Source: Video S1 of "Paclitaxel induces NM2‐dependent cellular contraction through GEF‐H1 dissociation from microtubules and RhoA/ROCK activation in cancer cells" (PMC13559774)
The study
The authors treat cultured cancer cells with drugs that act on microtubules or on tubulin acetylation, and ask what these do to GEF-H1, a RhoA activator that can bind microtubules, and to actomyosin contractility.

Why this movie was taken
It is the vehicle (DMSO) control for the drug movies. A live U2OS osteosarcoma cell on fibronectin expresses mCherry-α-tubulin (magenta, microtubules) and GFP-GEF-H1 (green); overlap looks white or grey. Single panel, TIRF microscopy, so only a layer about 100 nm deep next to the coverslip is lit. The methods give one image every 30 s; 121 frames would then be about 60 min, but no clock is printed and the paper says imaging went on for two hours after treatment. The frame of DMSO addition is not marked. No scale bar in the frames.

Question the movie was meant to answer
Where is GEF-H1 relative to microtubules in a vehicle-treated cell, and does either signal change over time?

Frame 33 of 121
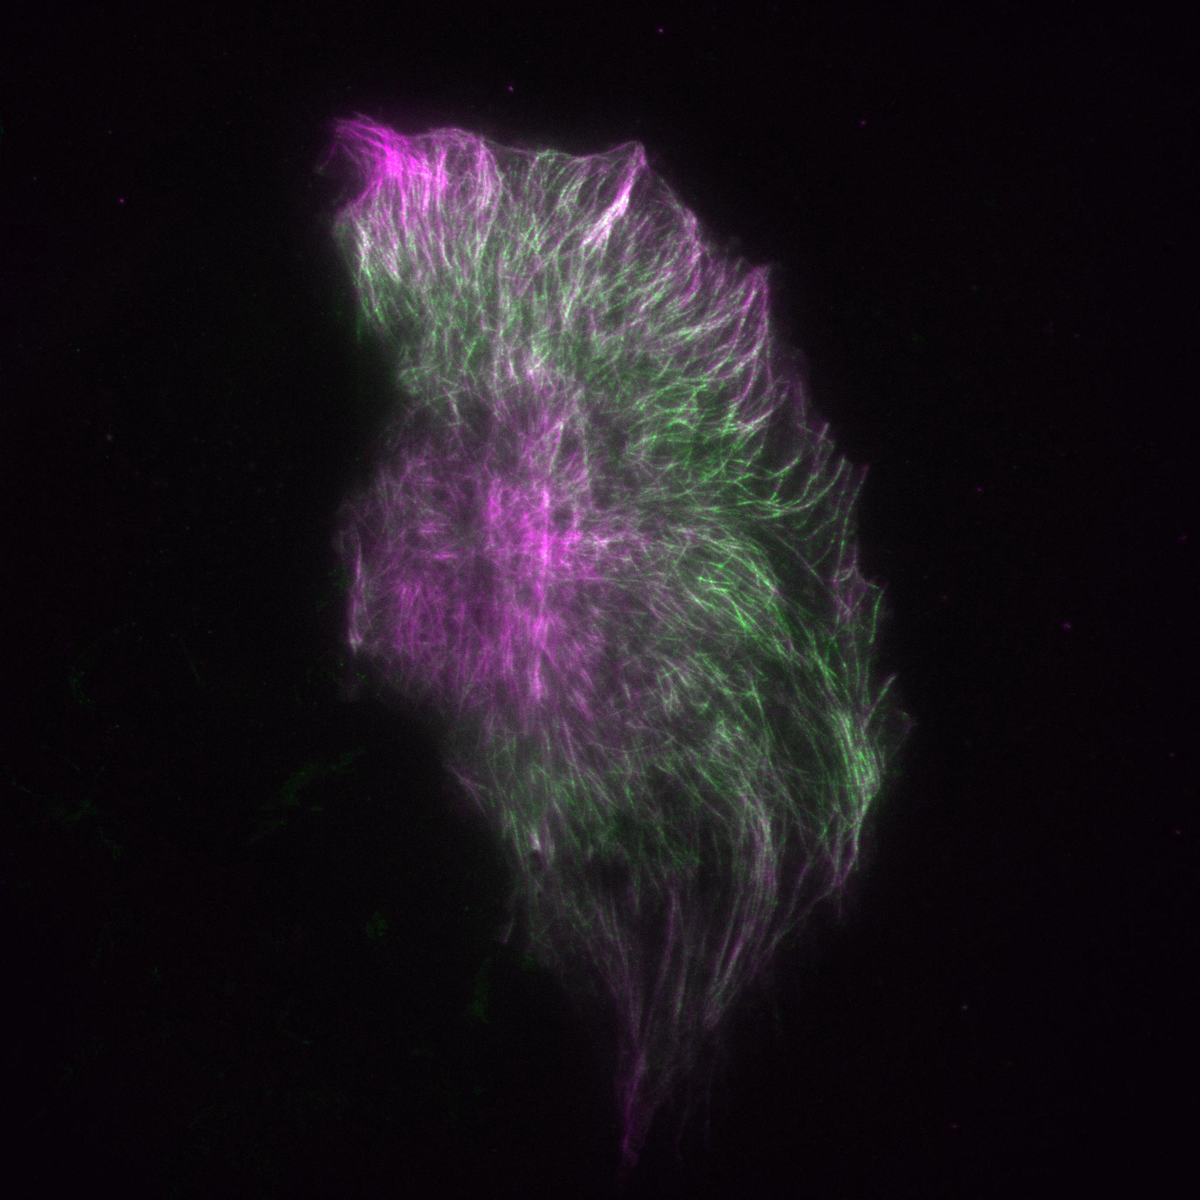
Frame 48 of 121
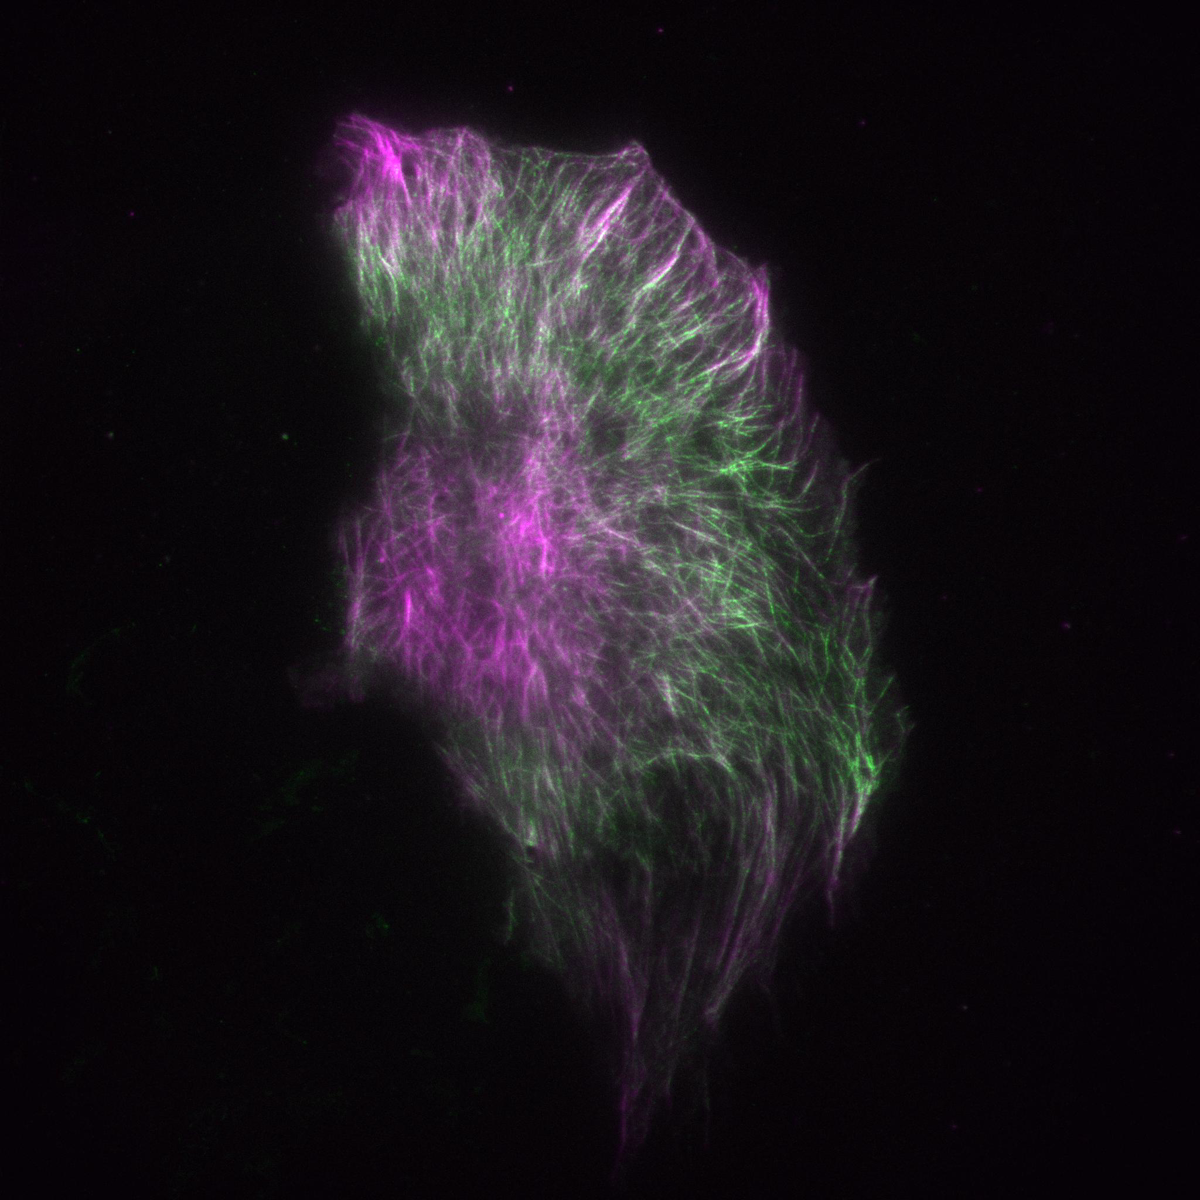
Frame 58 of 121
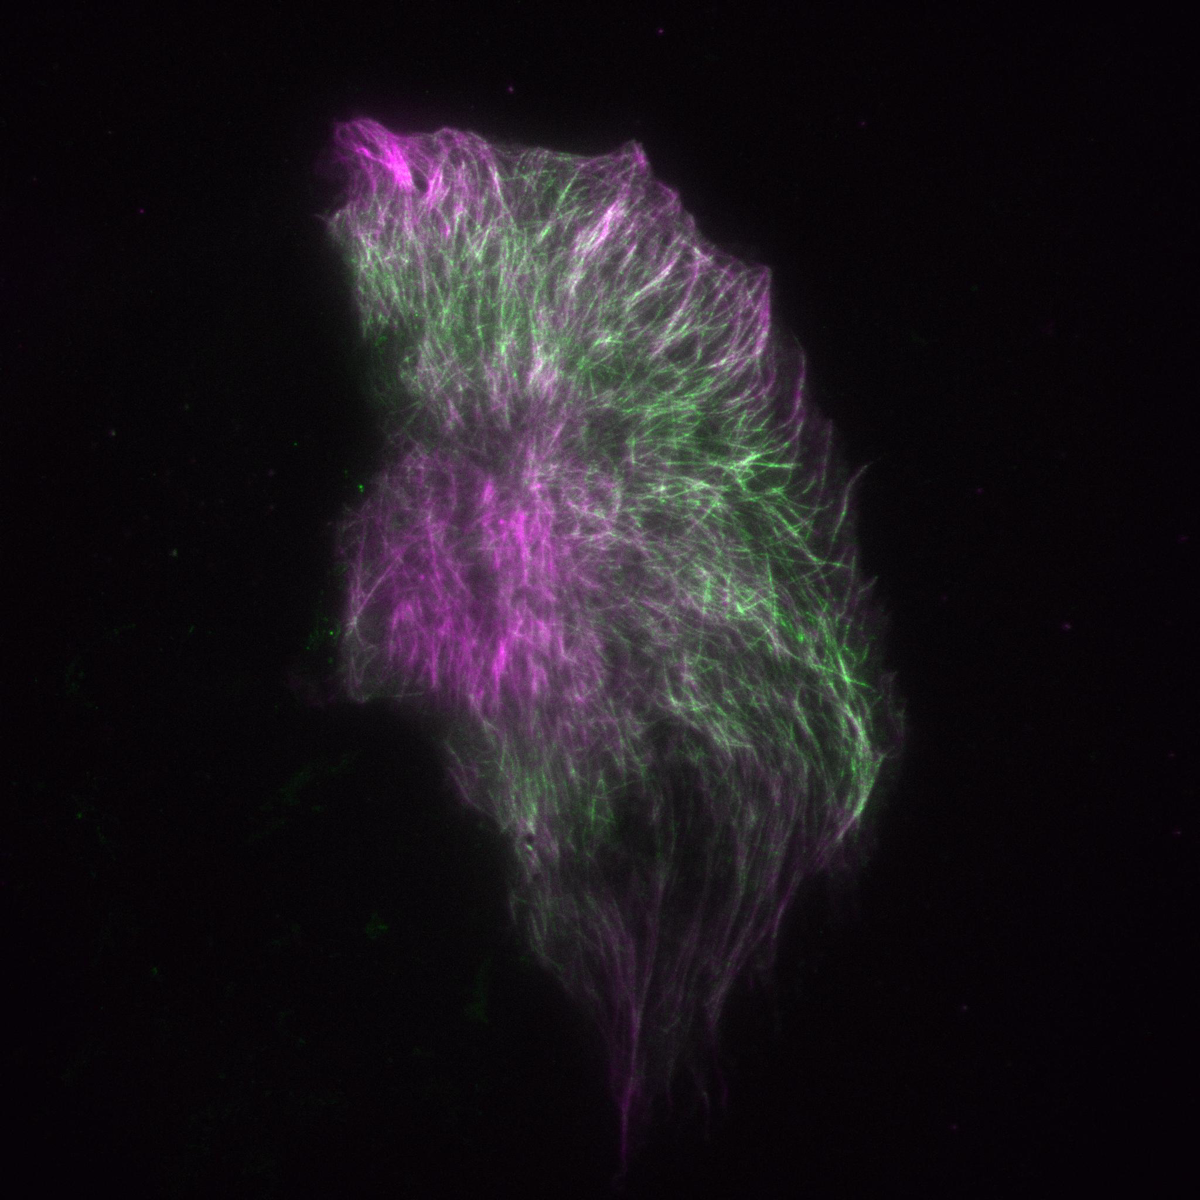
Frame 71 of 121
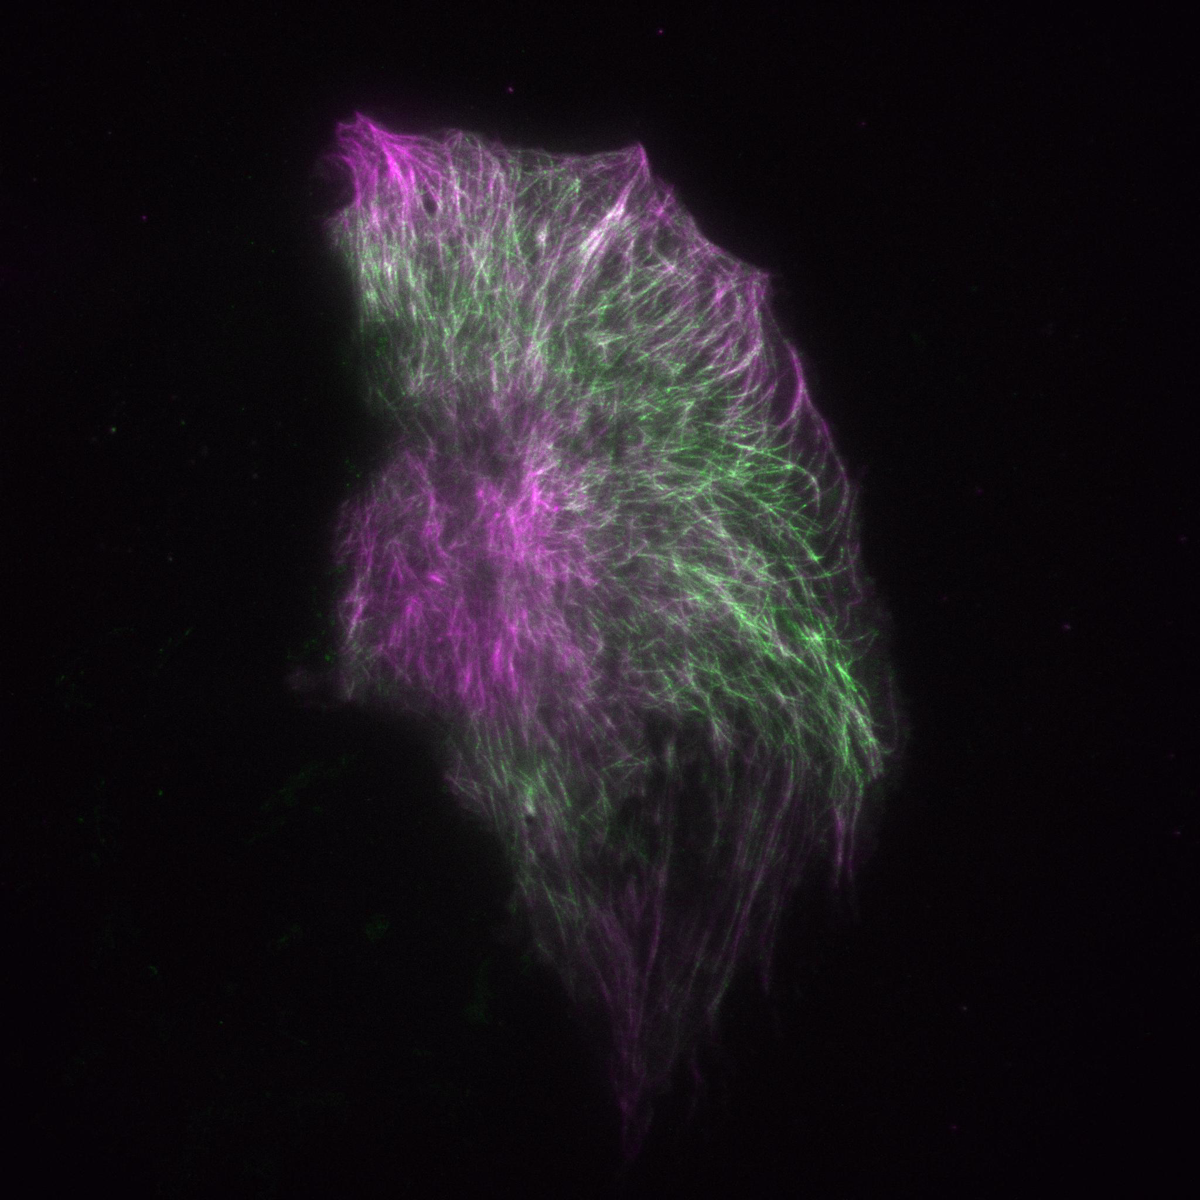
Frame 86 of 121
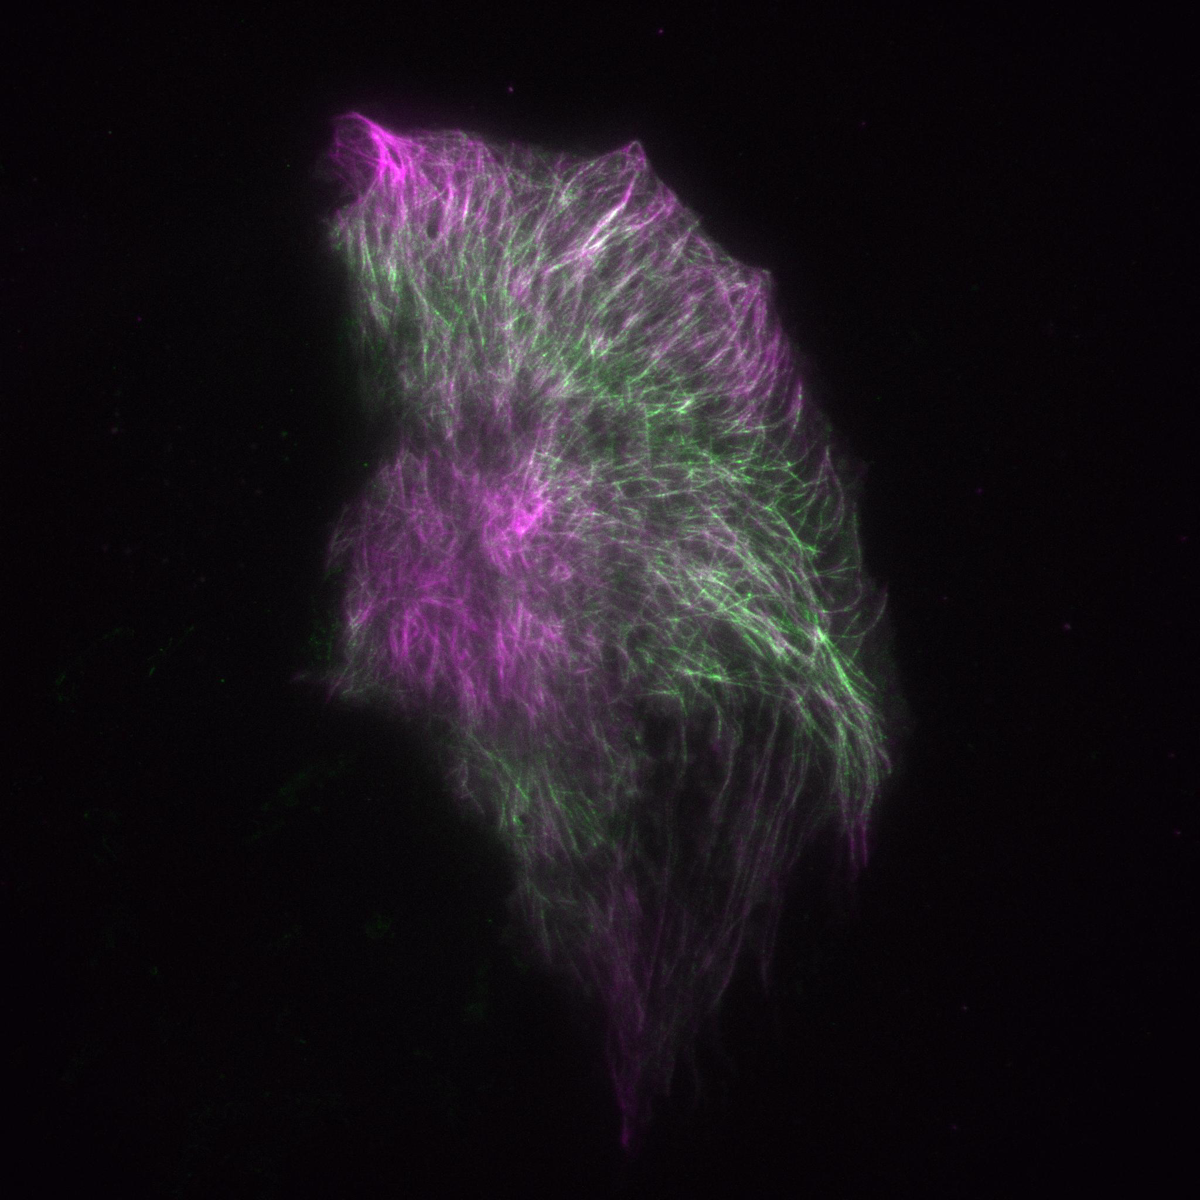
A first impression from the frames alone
A marginal tubulin bundle seems to stay GEF-H1-poor for many minutes, beside coated microtubules. Frames show: a tubulin-rich, GEF-H1-poor streak becomes distinct at the edge around frames 49-55, bows into a smooth arc by frames 66-73, then breaks up by about frame 79. Microtubules just inside stay strongly coated throughout. If this is one persisting bundle, it goes roughly 10-15 min (at 30 s per frame) without gaining a visible coat. Inference: slow GEF-H1 loading on fresh polymer, which my notes offered, then becomes less likely. A regional difference in lattice state, competing MAPs or available GEF-H1 becomes more likely. Continuous subunit turnover inside a bundle that only looks constant could still explain it.

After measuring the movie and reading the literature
Edge bundle looks GEF-H1-poor; cause unclear
In one untreated-control cell, a microtubule bundle at one stretch of the cell edge shows roughly half as much of the Rho activator GEF-H1 per tubulin as bright microtubules further in, but it is never bare, is not shown to be one lasting bundle, and the difference may be partly or wholly optical.

GEF-H1 is held inactive on microtubules, so its place on them matters for contractility. The first reader saw a tubulin-rich, GEF-H1-poor bundle at the margin of one vehicle-treated cell, thought it might last 10-15 min uncoated, and inferred a regional difference over slow loading.

What went against the coat reading comes first. Gaps between filaments show the same colour gradient, and once ratios are divided by it, only 2 of 12 margin sectors of this cell stay low (4 of 12 before). TIRF depth and azimuth were set separately for each colour. In the vinblastine movie, the strongest poor tip stays poor after microtubules are lost (0.66 to 0.60), although a cell centre and a tail rise. No available test separates optics from binding.

The streak itself is real: 1 bundle, 1 cell, distinct by frames 52-55 and merging by about 76-80. Its GEF-H1/tubulin ratio is 0.55-0.58, against 1.4-1.8 for two inner traces, but 0.52-0.54 against 0.88 at matched tubulin brightness. It is not bare: GEF-H1 is measurable on it in 28 of 28 frames.

Persistence is neither shown nor excluded. Tubulin drops to about 0.6 of its median once, at frames 57-58, while GEF-H1 drops only to 0.76. Other traces dip as often, and this bundle is the steadiest of six. At 30 s a bundle can be rebuilt or shifted between frames, so its duration cannot rule out slow loading.

A separate test addresses loading. Where tubulin newly appears, the ratio is nearly flat after one or two frames, at 0.55 in the magenta rim, about 1.0 in the lower rim and 1.1 inside. A small lag remains, weak once selection is symmetric and absent or unclear in other movies. So slow loading is unlikely to be the main cause, as the reader thought, though for another reason. It does not tell regional binding from optics.

Poor edge zones recur clearly in 2 of 4 measurable other movies after gap normalisation (s001 4 of 10 sectors, s005 3 of 11).

I give a real regional coat difference about 40%, and optics, height or local composition about 40%. The source text does not mention the zone; none of its figures could be opened. PMC13751295 already shows GEF-H1 avoiding acetylated and expanded microtubules. What is left is a location in one cell, of modest interest.

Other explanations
1. Optics, filament height, or local tubulin/GEF-H1 composition rather than coat: about 40%. FOR: penetration (90-130 nm) and azimuth were set per wavelength; gaps show the same gradient, 0.71 at the rim, 0.84 and 1.06 inward; only 2 of 12 sectors survive gap normalisation; the s005 tip stays poor after vinblastine, though that tip may belong to another cell with other expression. AGAINST: greener margin alongside; the bundle keeps about 0.8 after gap division, against about 1.3-1.7 inside (my arithmetic). Gap pixels contain filament blur, so dividing may over-correct.
2. Slow loading on fresh polymer as main cause: about 10%. FOR: top rows of the bundle read about 0.3-0.4 at f53 and f55 and 0.6-0.75 at f56-61; onset t0/t3 in the magenta rim is 0.83 [0.71-0.96]; G falls less than R in the dip. AGAINST: the plateau comes within 1-2 frames; with selection on both channels 0.88 [0.77-1.00] forward, 1.16 reversed; s001 0.97 and 1.00; s005 shows no clear rim effect. R/G order within a frame is unknown.
3. One bundle or its core persisting throughout: about 20% and compatible with 1 above. FOR: steadiest trace, coated remnant at f57-58. AGAINST: the tubulin halving and regrowth; texture correlation 0.24 at lag 1, 0.09 at lag 2, which noise could also give.
4. Stacked filaments looking magenta: contributes. G/R falls with tubulin contrast in every zone, partly selection bias.
5. Acetylated or expanded stable lattice: known to exclude GEF-H1; no marker here, so untested.

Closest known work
PMC13751295 (opened in passages), nearest: same tagged proteins in U2OS. GEF-H1 binds most microtubules but is barely detected on acetylated ones and avoids StableMARK-marked ones; it avoids expanded GMPCPP seeds. Same: uneven GEF-H1 among microtubules of one cell. Differs: sorted by lattice class, not edge region; its discussion expects GEF-H1 to be directed to protrusions where microtubules are actively remodelled. PMC13559774 (source, opened): tyrosinated over acetylated. PMC11471893 and PMC11217342 (not opened, search abstracts): expanded lattices in cells; microtubules and focal adhesion contractility. What is left as new is only a location: one stretch of margin in one cell with a low GEF-H1/tubulin ratio, cause unknown. Searches found no report of it.

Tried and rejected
Saturation and gross misregistration as causes. Focus flicker for the f57-58 dip. General edge effect. My own stronger turnover claim: withdrawn, because other traces dip as often and the bundle is steadiest. A strong loading lag: 0.40 to 0.60 uncorrected, shrank after correction. Gap normalisation and vinblastine both weakened the coat reading. s003 gap values rejected for debris. One failed script was rerun as a check.

